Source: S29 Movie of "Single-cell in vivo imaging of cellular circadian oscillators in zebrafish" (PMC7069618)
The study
The authors made a transgenic zebrafish, Tg(nr1d1:VNP), in which the promoter of the clock gene nr1d1 drives a short-lived, nuclear fluorescent protein (Venus-NLS-PEST). They image live larvae by two-photon microscopy and follow single cells, under light-dark cycles or constant darkness.

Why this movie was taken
It shows the pineal gland of one larva ("DD fish 5") raised in constant darkness from just after birth and imaged from 5.0 days postfertilization, every 2 h for one day. Green is the reporter; brighter means more reporter protein. The larva was mounted in agarose and viewed from the dorsal side. Twelve image stacks are combined in a row, one per time point, presumably earliest at left (the order is not stated for this movie). Playing the movie appears to step through depth in all stacks together, so frames are not successive times. Stacks were aligned to each other for cell tracing, which may explain black edges. No clock or scale bar is seen in the frames shown.

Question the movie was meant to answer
In a larva raised without light cycles, how does reporter brightness in individual pineal cells compare across the twelve time points, and from cell to cell?

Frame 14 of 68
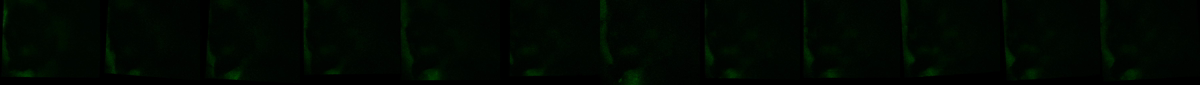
The zebrafish pineal gland is a small, light-sensitive organ at the top of the brain, where photoreceptor cells carry their own clocks and make melatonin at night. In each clock, CLOCK and BMAL proteins switch on genes such as nr1d1, whose protein represses bmal1, while Per and Cry proteins feed back on CLOCK-BMAL, so nr1d1 transcription normally rises and falls daily. Here the nr1d1 promoter drives Venus-NLS-PEST, which collects in nuclei and is degraded quickly, so brightness should follow recent promoter activity with some lag. This larva has had almost no light cycles to start or align its clocks. The test is whether individual cells still oscillate, and whether they peak together, or instead hold steady, differing levels.

At this depth the tissue shows no distinct reporter-filled nuclei at any of the twelve time points, only faint diffuse patches, also in the close-up. The plane probably lies outside the main group of expressing cells. A brighter band along one margin and patches at its base recur in most panels; they may be surrounding tissue, autofluorescence or out-of-focus cells. Because the dimness is shared by all time points, it cannot be read as a clock trough, and rhythmicity cannot yet be judged.

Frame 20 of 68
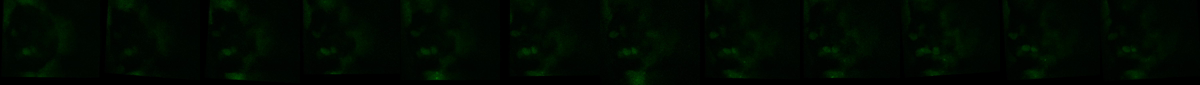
The focal plane is now entering a layer where individual cells express the reporter, so some cells keep the nr1d1 promoter active in this larva despite its near-lack of light cycles. Compact bodies, probably nuclei holding Venus-NLS-PEST, sharpen steadily with depth: a neighbouring cluster near the base of the tissue and, in many panels, a lone cell nearer the margin. The elongated member of the cluster may be two or more touching nuclei. Their emergence reflects depth, not promoter induction. The marginal band fades over the same steps, which suggests that it is a separate, shallower or deeper structure.

The cluster recurs in most panels, so the same cells can probably be matched across time points. It is very faint in the second panel and clearer in most later ones, while the lone cell is hard to see in the first few. That could be rising nr1d1 activity, but small depth mismatches between stacks would look the same, so a rhythm cannot yet be claimed.

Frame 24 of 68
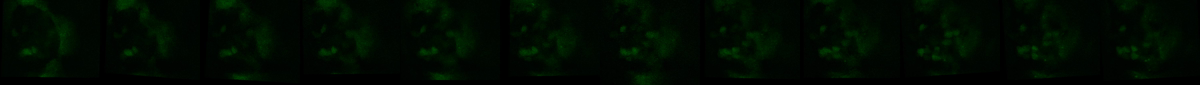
The optical section is now passing through more of the expressing population, and nr1d1 promoter activity appears spread among separate cells of unequal brightness. In the seventh panel, the basal cluster keeps its two main bodies, while a nucleus sharpens nearer the margin, a small body appears just below the cluster, and patches strengthen farther across. The earlier lone cell fades there as the new marginal one sharpens, so these are probably two cells at different depths that must not be merged when tracing.

The cluster is now plain in the second panel too, so its earlier faintness was probably a depth offset rather than low promoter activity. The later panels, especially the last three, still show more distinct bodies than the first few. If time runs left to right, reporter may be accumulating as these cells mature, or a clock may be rising; differences in depth or alignment remain possible. Following each nucleus through its brightest plane would help separate these.

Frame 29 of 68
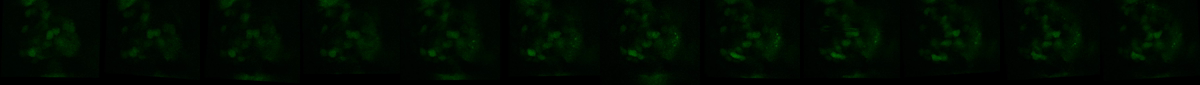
The section now cuts through the middle of the expressing population, where neighbouring cells in the gland hold different amounts of reporter. In the last panel, the upper cell of the basal cluster fades while the lower one brightens and is joined by an adjoining body. Centrally, a touching pair of nuclei and one beside it sharpen. This turnover is cells passing through focus, not promoters switching on and off. The tiny puncta along the far margin are too small for nuclei and may be autofluorescent granules; the haze around them could be out-of-focus cells.

In the first panel, an arc of brighter, nucleus-free tissue bounds a rounded dark area for the first planes, probably the outline of the gland, before the central nuclei appear inside it. Its stack is therefore probably tilted or offset in depth. The basal cells in the second to fourth panels stay dimmer at every plane here than in most panels from the eighth onward. However, the later panels carry the lower basal body through its brightest plane within this interval, while the early panels are still approaching it. Part of that gap is therefore depth, and a real rise in reporter must be judged where each nucleus is sharpest.

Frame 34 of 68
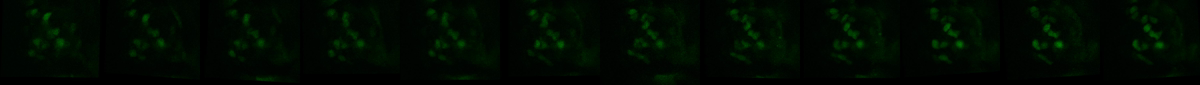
Neighbouring pineal cells are still driving the nr1d1 promoter at unequal strengths, and the section now reaches a chain of them running from the near margin into the centre. In the seventh panel, the elongated basal pair fades gradually while the chain separates into several nuclei, and a round nucleus just beyond its inner end emerges and becomes one of the brightest. Streaks across that panel partway through probably reflect larval movement during scanning, so brightness there is unreliable.

The far-margin haze and puncta fade without resolving into nuclei, which weakens my suggestion that the haze was out-of-focus cells; autofluorescent or scattering tissue is likelier.

The chain does not change as a unit across time points. Its inner nucleus is modestly brighter in the last three panels than in the second and third, whereas a crescent-shaped nucleus near its marginal end is brightest in the first panel and appears to lose over a third of its signal by the last three. Crowding makes that match less certain, but it fits cells with different phases better than one shared rise. The first panel is also fairly bright overall, but so was its nucleus-free marginal band at earlier planes, so a general difference in signal between stacks is a likely cause.

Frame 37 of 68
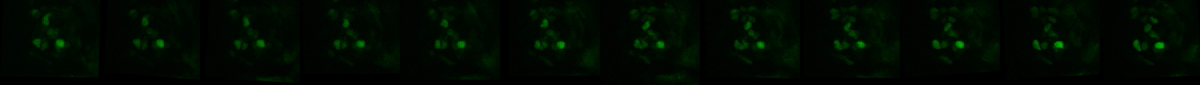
The brightest pineal cell in this layer now stands well above its neighbours, so nr1d1 reporter levels differ sharply between cells a nucleus or two apart. In the eleventh panel, this cell's round nucleus brightens over the first steps and then levels off, suggesting the section is near its middle. The central chain fades, while an elongated basal nucleus stays bright beside a rounder one that remains dim through all four planes. That persistent gap points to unequal reporter content, through different clock phase, amplitude or cell type, although the dim nucleus may brighten deeper. A thin, rod-like body below them fades; it may be a flattened nucleus of a different cell type.

The bright nucleus appears in every panel at these planes, so depth matching here looks reasonably good. It still seems somewhat dimmer in the second to fifth panels than in the last few, modestly supporting a temporal change, but its peak brightness in each stack must be compared before calling it a rhythm.

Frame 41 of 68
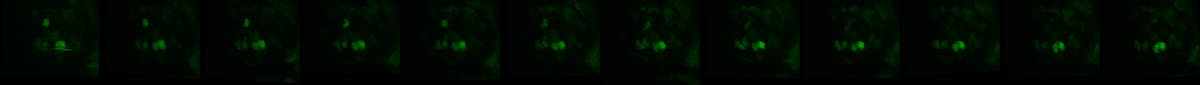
The pineal cell that looked brightest now proves to have close neighbours that also drive the nr1d1 promoter. In the last panel, a second nucleus steadily sharpens against its basal side, while the bright body broadens into an arch with a further lobe, suggesting two or three touching nuclei. They need separate tracing, because a merged signal could hide differences in clock phase. The elongated basal nucleus fades as its section passes, but its rounder neighbour barely brightens before dimming too. At their own sharpest planes in this panel, the rounder cell holds about half as much reporter. The two are much closer in the seventh and eighth panels, where their outlines touch, so the gap may vary with time. That would favour different phase over a fixed difference in cell type, if the match is right.

A compact nucleus nearer the margin persists through these planes in the first six panels but is gone or fading in the later ones. Its sharpest plane shifts progressively, from about frame 40 in the first panel to frame 34 in the last, while its peak brightness stays much the same. Its early loss is therefore tilt or growth of the gland's near side, not a falling promoter, and this cell shows no clear rhythm over the day. Depth matching is much better at the bright basal cells. Scan streaks make the first panel's last two planes unreliable.

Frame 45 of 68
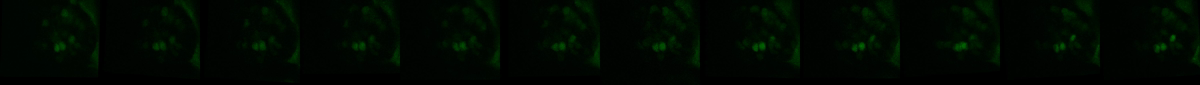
The brightest body now proves to be at least two pineal cells, each with its own nucleus holding nr1d1 reporter. In the first panel, once the scan streaks clear, a dark cleft separates two closely apposed nuclei that look similar here, but this section meets them at different levels. The inner nucleus, on the side of the newly emerging cell, is already past its sharpest plane, where it was over half again as bright as its partner becomes at its own best plane. The two cells therefore hold unequal reporter, and the match in brightness comes from depth. The pair recurs in the other panels, making it a good candidate for separate tracing.

The marginal nucleus fades quickly while two others emerge, one beside the pair and one farther across the gland, as cells pass through focus. The nucleus beside the pair appears in the last three panels a plane or two before the first, and the marginal one disappears earlier in the later panels. This strengthens the case for depth drift or tilt. The new nucleus's greater brightness in the last panels therefore cannot yet count as higher promoter activity; its peak must first be found in every stack.

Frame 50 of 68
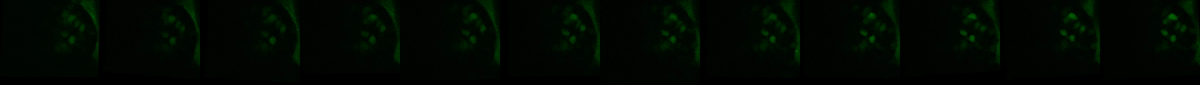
The section now moves past the apposed pair into a deeper or shallower set of expressing cells, so nr1d1-driven reporter extends through several layers of the gland. In the eighth panel, the pair fades steadily while the nucleus beside it brightens quickly, then holds near a maximum over the last three planes. An elongated nucleus next to it and a group farther across then sharpen, as cells come into focus.

The nucleus beside the pair passes its maximum in every stack here, a little earlier in the last two panels than in the first few, consistent with the depth offset. At those maxima it is about 1.7 times brighter in the last five panels than in the second to fourth, climbing almost steadily to the end. The nucleus-free tissue band now visible on the far side of the gland shows no such rise, so a general gain in signal is unlikely. This cell's reporter therefore probably did increase. Another nucleus farther across changes much less after the first panel, so the increase is not uniform.

Within the eighth panel's pair, the nucleus nearer this cell stays brighter as both fade, as expected if it simply holds more reporter than its partner.

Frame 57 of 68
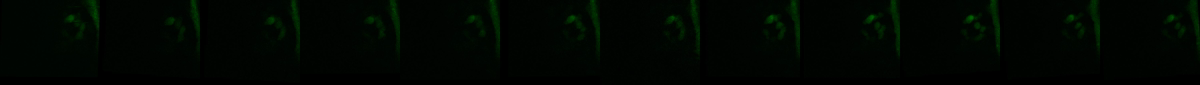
The expressing pineal cells now form a ring around a dark centre, as the section approaches the far side of the labelled population. In other work, such as in salmon, pineal photoreceptors surround a lumen into which their outer segments project [PMC13243063]. The dark centre may be that lumen, but it could equally be filled by photoreceptors with little reporter. In the last panel, the two nuclei on the side away from the far-side tissue band fade first. The large, bright body breaks down to one oval nucleus that stays brightest, so it probably held several cells. An inner nucleus near the band sharpens and then dims, while its neighbour seems to give way to a longer nucleus.

The general dimming is depth, not falling nr1d1 transcription. At their own sharpest planes, most ring nuclei are brighter from the eighth panel onward than in the second to fourth, by about twofold in one and about 1.5-fold in two others, while one beside the band gains only about a tenth. The nucleus-free band stays level over these panels, so the rise is probably real and differs between cells. The first panel's nuclei are somewhat brighter than the second's, but its band is brighter by a similar fraction, so I withdraw the dip: a rise from a low start is better supported. The last two panels dim sooner than the tenth, which fits their depth offset, so that is not evidence of a clock decline.

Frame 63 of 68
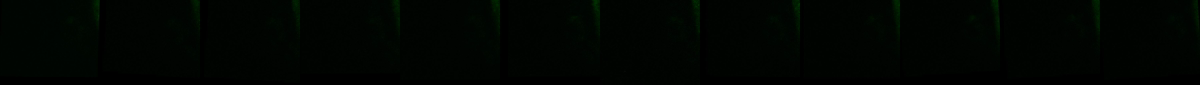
The section is leaving the nr1d1-expressing population, so the lower reporter signal marks the anatomical limit of the labelled cells and not clock repression of their promoters. In the ninth panel, the ring's far-side nuclei vanish first, then the round inner nucleus and the longer one beside it. The bright oval nucleus lingers as a blur and is almost gone by the last plane. Its persistence may mean that it extends farther in depth, or simply that more reporter stays detectable out of focus.

No expressing nucleus closes over the ring's dark centre, so a lumen remains possible, but any cells capping it must be unlabelled or too dim to see. The marginal band outlasts every nucleus and shows no nuclei itself, favouring autofluorescent or scattering tissue outside the gland.

Traces remain longest in the ninth and tenth panels and, more weakly, in the first. That fits their brighter nuclei, but depth offset could do the same, so these planes add little evidence about rhythm.

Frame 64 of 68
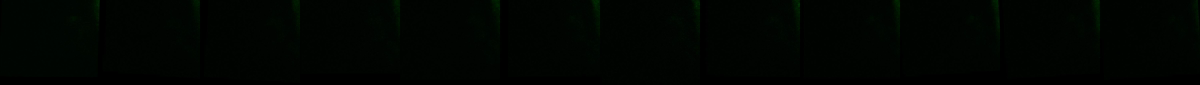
The section now lies essentially beyond the nr1d1-expressing pineal cells. In the last panel, two vague patches persist where the ring had been, with no nuclear outline and almost no change over this single step, so they are probably out-of-focus light from the cells just passed. The far-side tissue band still outlasts them in nearly every panel, as expected for tissue outside the labelled population. Neither says anything new about promoter activity.

This nearly empty plane does expose differences between stacks. The first panel has a higher, even background than the others, including where no cells are seen, so that signal is probably detector offset, stray light or scatter and not reporter. The excess is only about two brightness levels, while most nuclei stood tens of levels above background, so it cannot explain the first panel's brighter nuclei. Those are better explained by a general gain in that stack's signal, because its nucleus-free band was about a sixth brighter too. The contrast between the early panels from the second onward and the later ones is not affected, since both their backgrounds and their bands are similar.

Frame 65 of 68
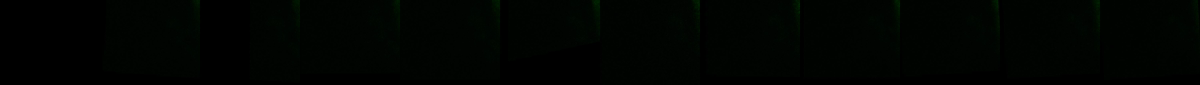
The pineal cells show no biological change here; the section is running out of recorded tissue beyond them. The first panel goes completely black in one step, losing even its background and marginal band, far too abruptly for reporter decay or loss of focus. Its aligned stack has most likely ended. Part of the third panel is also blank, and the sixth is cut along a slanted edge, as expected if tilted volumes were rotated to match one another. That agrees with the drift seen among the nuclei, which was up to six planes on the gland's near side and about one on its far side.

No distinct expressing nuclei are visible in the remaining panels, so these blanks say nothing about nr1d1 rhythm. The first stack's raised background was present at earlier planes among the nuclei too, so it is not peculiar to that stack's last plane.

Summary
In zebrafish pineal cells, CLOCK-BMAL drives nr1d1, whose protein represses bmal1, while Per and Cry feed back on CLOCK-BMAL. Transcription therefore normally cycles daily. Venus-NLS-PEST follows nr1d1 promoter activity with a lag, because it must be made, mature and be degraded.

The frames step through depth. Time runs across the twelve panels, nominally 0 to 22 h after 5.0 days if ordered left to right; the gland's near side drifts progressively in depth across them, which fits a time order. Expressing nuclei are absent at frame 14, emerge by about frame 20, and spread through the gland by frame 29. Around frames 37-45 the section crosses the brightest cells, including two closely apposed nuclei. Near frame 57, nuclei ring a dark centre, and they are gone by frames 64-65. These appearances and losses reflect anatomy.

When 17 nuclei are matched across all panels at their own sharpest planes, with background removed, 13 are at least 15% brighter from the eighth panel onward (about 14-22 h) than in the second to fourth (about 2-6 h). The median rise is about 1.3-fold and the largest about twofold. Three change little and one appears to fall by a fifth. A nucleus-free tissue band stays level over the same panels, so most of the rise is probably reporter.

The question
The movie answers it partly. Cells differ clearly: near the middle of the gland the brightest nucleus is over half again as bright as the one touching it, and across the gland matched nuclei span about tenfold. Time courses differ too. One nucleus beside the bright pair climbs almost to the end, several peak around the seventh to ninth panels, a marginal one holds steady, and another near it declines. So a common upward trend is mixed with individual courses. In other work, pineal oscillators without light cues are thought to run out of phase, with light synchronizing clocks that already exist [PMC4009245].

The first panel's slightly brighter nuclei do not show a dip, because its tissue band is brighter too. Two light-dark larvae filmed in the same way fall clearly in their last panels, which this larva does not. One day shows at most one cycle, panel order is presumed, only about a third of the nuclei could be matched, and crowding can swap neighbours. Rhythm and phase in each cell therefore remain unproven.

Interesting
First, nuclei ring a dark centre around frame 57. It could be the pineal lumen, but in the companion aanat2-labelled gland the interior holds photoreceptors with little reporter. I am confident of the ring and unsure of its centre; a membrane label plus an outer-segment opsin stain would test it.

Second, the rounder basal nucleus holds about half the reporter of its elongated neighbour in the last three panels, but the two are close in the seventh and eighth. That suggests different phases rather than a fixed difference, although the two outlines touch there and may be confused. Tracing both for several days, then staining for photoreceptor and projection-neuron markers, would separate these.

Third, most nuclei brighten from the early panels to the later ones, and two other dark-raised larvae also rise after their third panel. Without light cycles, this could mean shared timing from early development, coupling, maturation, or resetting by the imaging laser. My confidence in the rise is moderate and in its cause low. Siblings whose imaging starts at staggered times, with a non-clock nuclear reference, would help: resetting should follow imaging onset, and maturation should follow age.

